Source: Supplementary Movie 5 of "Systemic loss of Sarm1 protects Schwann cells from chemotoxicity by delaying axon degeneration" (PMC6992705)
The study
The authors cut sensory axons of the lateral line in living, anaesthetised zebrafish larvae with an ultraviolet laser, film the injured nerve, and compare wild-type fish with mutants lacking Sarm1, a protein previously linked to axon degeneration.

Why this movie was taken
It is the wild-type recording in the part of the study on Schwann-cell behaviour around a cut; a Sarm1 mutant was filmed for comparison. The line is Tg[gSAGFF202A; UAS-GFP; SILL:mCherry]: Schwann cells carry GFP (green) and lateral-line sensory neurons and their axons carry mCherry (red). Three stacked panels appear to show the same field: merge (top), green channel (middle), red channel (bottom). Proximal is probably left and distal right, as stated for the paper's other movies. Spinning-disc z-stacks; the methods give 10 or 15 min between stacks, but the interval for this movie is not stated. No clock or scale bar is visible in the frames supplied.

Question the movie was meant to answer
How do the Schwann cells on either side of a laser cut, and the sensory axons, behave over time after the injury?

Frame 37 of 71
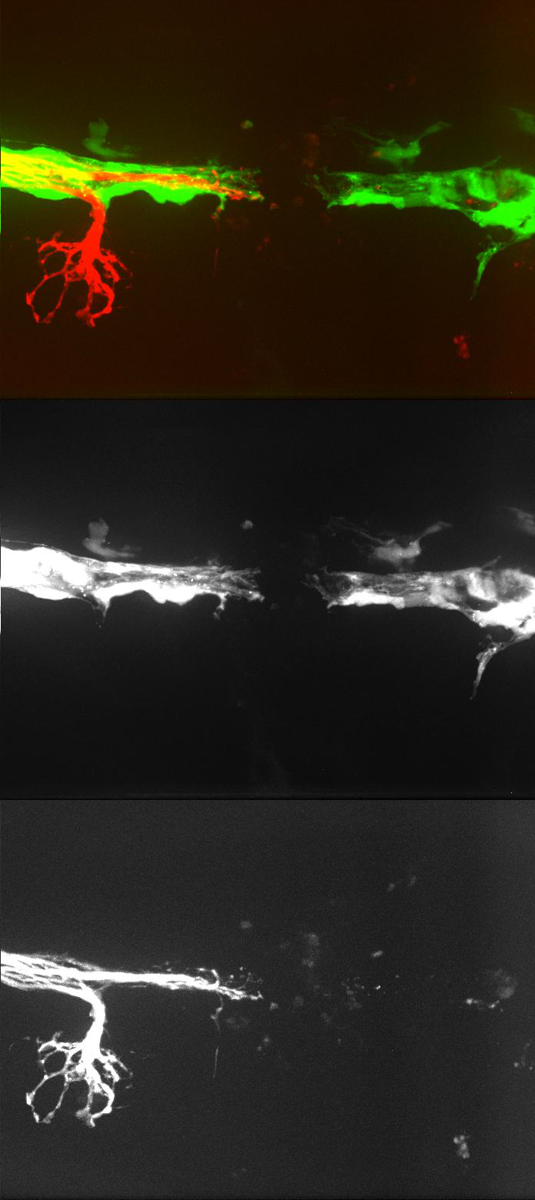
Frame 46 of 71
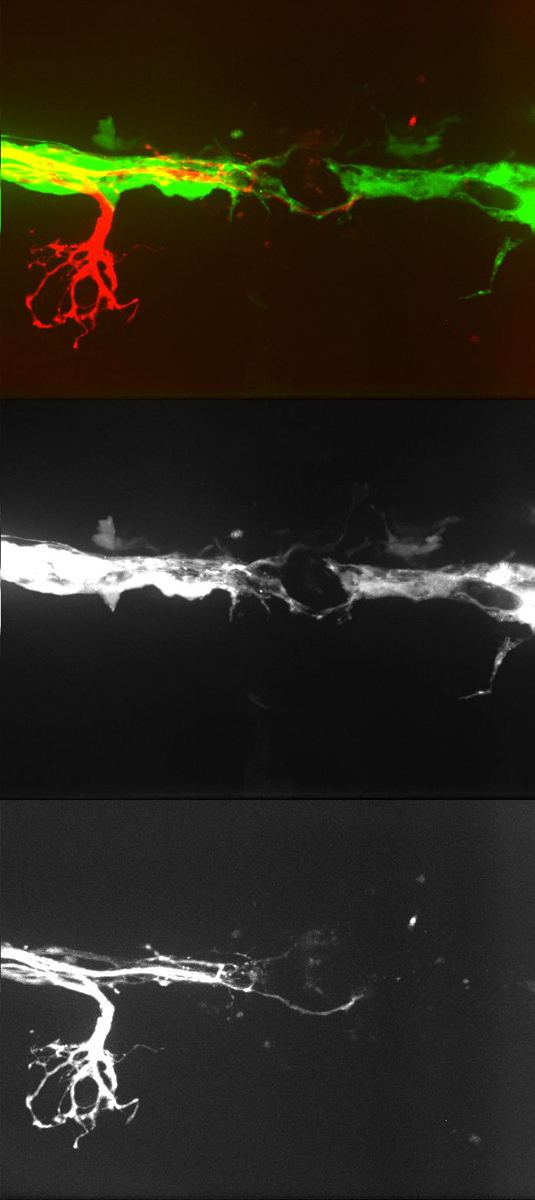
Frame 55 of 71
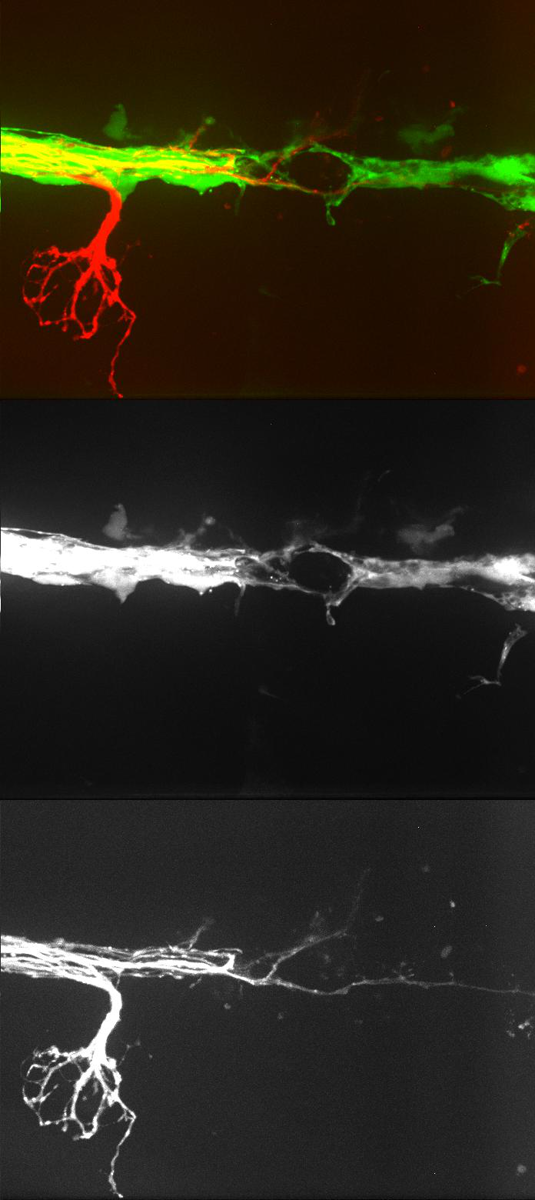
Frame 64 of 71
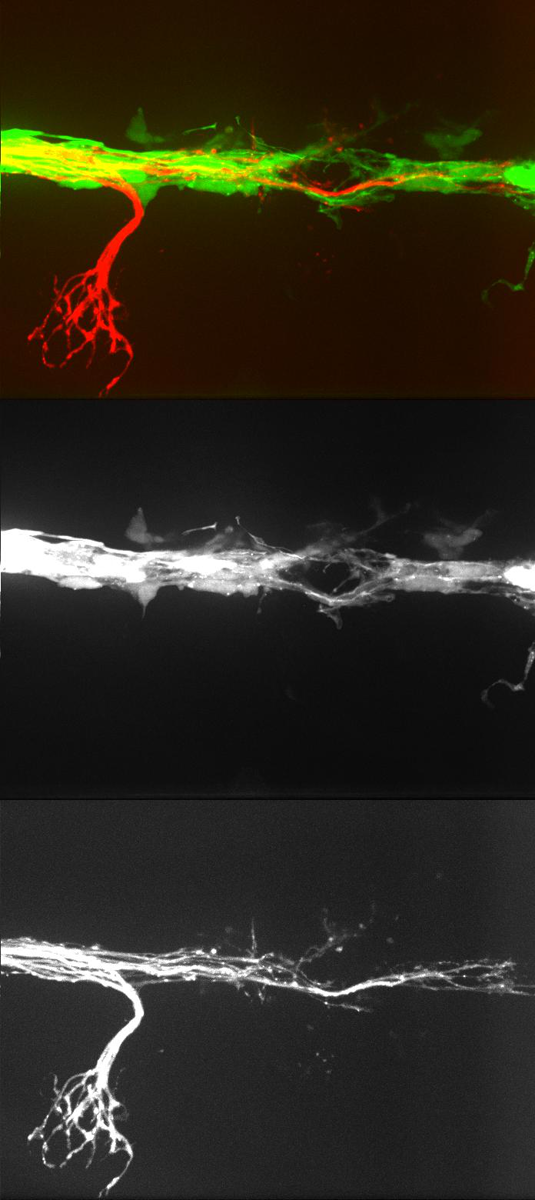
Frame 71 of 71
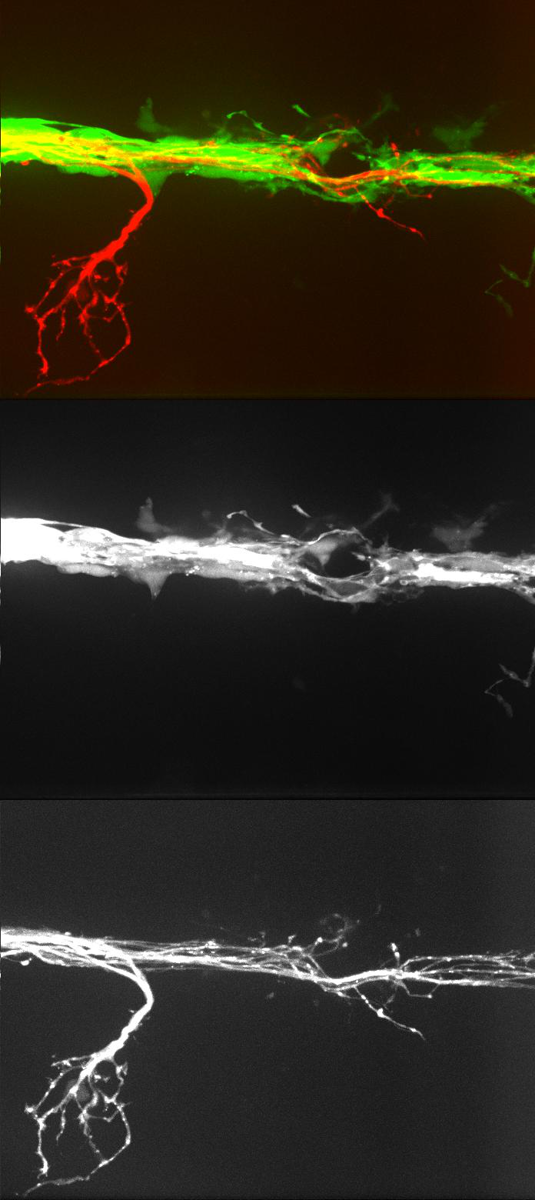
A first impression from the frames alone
The regenerating trunk seems to switch investment from the misrouted upper branch to the bridge branch. Seen: at frames 55-57 the upper branch is as strong as or stronger than the lower fibre. By frame 59 the lower one is thick with an advancing front, and by frames 61-64 the upper one is beaded and fragmentary, while a GFP-positive process along its path persists. Inference: two branches of one axon, or of a few, may compete for transported material, so success of one starves the other. This would be selective pruning without loss of the glial track. The alternative is unrelated axons, one failing while followers arrive on the other route.

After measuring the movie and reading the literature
Regrowing nerve thickens bridge route; stray branch thins
In one cut fish nerve, a side branch that strayed upward became thin and beaded soon after a bright wave, probably of later axons, followed the first fibre across the glial bridge; whether the two events are linked, or share any axon, cannot be told from this film.

The test that would decide this, knowing whether the two branches belong to one axon, cannot be made: every lateral-line sensory neuron is labelled. Nor was the bridge branch ever cut. What follows describes one fork in one wild-type larva.

After the laser cut, a first thin fibre crosses the gap on a lower glial bridge while a second outgrowth climbs away from the nerve. The first reader saw strength pass from the upper branch to the lower. The relative change is real. Tracing both arms gives an upper/lower ratio of about 1.3-2.3 up to frame 55 and 0.25-0.34 at 62-66. Repeating it with local background and shifted starting points gave the same picture: lower 236, 854 and 1047 in frames 49-55, 57-61 and 62-66; upper 316, 505 and 271. The swing is thus mostly lower-arm growth. The upper first brightened, then fell 46% from that peak to about 14% below where it began, and turned beaded from frame 59, but a remnant lasts to frame 71. A cruder measure is erratic for the upper arm, and focus loss is not excluded.

The lower arm thickens as a bright front advances, unevenly, from x 334 at frame 57 to 518 at 64, with a thin fibre visible ahead of it. I infer follower axons. The upper outgrowth starts from a separate spot at frame 46 and seems to receive other strands later, so a single shared parent is doubtful.

Some evidence goes the other way. The lower rise does precede upper beading; the pioneer may itself brighten about two-fold. In the Sarm1 mutant, the only other informative movie, the spur once dimmed while the lower fibre stayed thin, which speaks against coupling, but it also fell again after the lower thickened. Movies 1-3 have no fork.

The paper describes fibres following glial bridges with mild defasciculation. Supplementary Figure 3 pictures both tips and the later thick lower bundle with a faint upper branch, without comment; Figure 8 shows other experiments. Retraction of mistargeted regenerating axons, followers joining a pioneer, and growth-retraction cycles in this nerve are published.

I judge follower recruitment with partial withdrawal of a stray branch most likely (65%), competition within one axon possible (15%). What remains new is only the measured order of events in a single fork.

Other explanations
(a) Competition between sister branches of one axon (about 15%). For: a visible fork; lower rise before upper decline; possible pioneer brightening; last fall in Movie 6. Against: no upper loss during the steepest lower rise (frames 55-58), instead a rise; separate base at 46; one Movie 6 spur decline without lower thickening. A delayed effect would escape these objections.
(b) Upper axons withdrawing and re-extending along the bridge (about 12%). For: the smooth upper stem becomes thin and beaded at 59-60 as the front advances. Against: front already on the bridge at 57-58 while the upper is bright; no transfer was seen, though frame spacing could hide it.
(c) Focus or projection change lowering the upper signal (about 8%). For: z-projection, tissue drift, erratic column measure. Against: beading is a shape change; nearby haze and GFP remain visible. Bleaching is unlikely.

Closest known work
All opened as passages around search words, except PMC3240471 (full).
Nearest: PMC10464982: mistargeted regenerating zebrafish motor fascicles bleb and retract selectively (37.8% of mistargeted length lost, 30 to 48 hpt, n = 10 fins), others persist. Same kind of stray-branch loss; differs in nerve and in acting in target muscle.
PMC6008306: sprouts extend and retract, one pioneers the gap, followers join it. Same as the bridge thickening; motor nerve.
PMC4457030: same lateral-line line; growth and retraction alternate, axons cross when glia bridge the gap, some remain defasciculated.
PMC4214607: lateral line; single-cell labelling shows late axons behind the pioneer; without Schwann cells axons extend and retract in many directions.
PMC12848573: lateral-line pioneers and followers, not stray-branch loss.
PMC3240471: model of tubulin competition between neurites, stating that growth of one is often accompanied by retraction of others; the proposed mechanism is an existing idea.
Left as new: only the frame-by-frame time order of the two arms in one lateral-line fork.

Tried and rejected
Fixed-box measures were not used because the field jitters by tens of pixels. The top-hat measure of the distal upper branch ("far") is dominated by debris and haze. The pioneer-only measure is contaminated by a neighbouring branch and later followers. My first by-eye front positions (about 395 at frames 58-59, 490 at 62) were not reproduced by the tracker (341, 323, 442), so I report the tracked values. Movies 1-3 were uninformative.

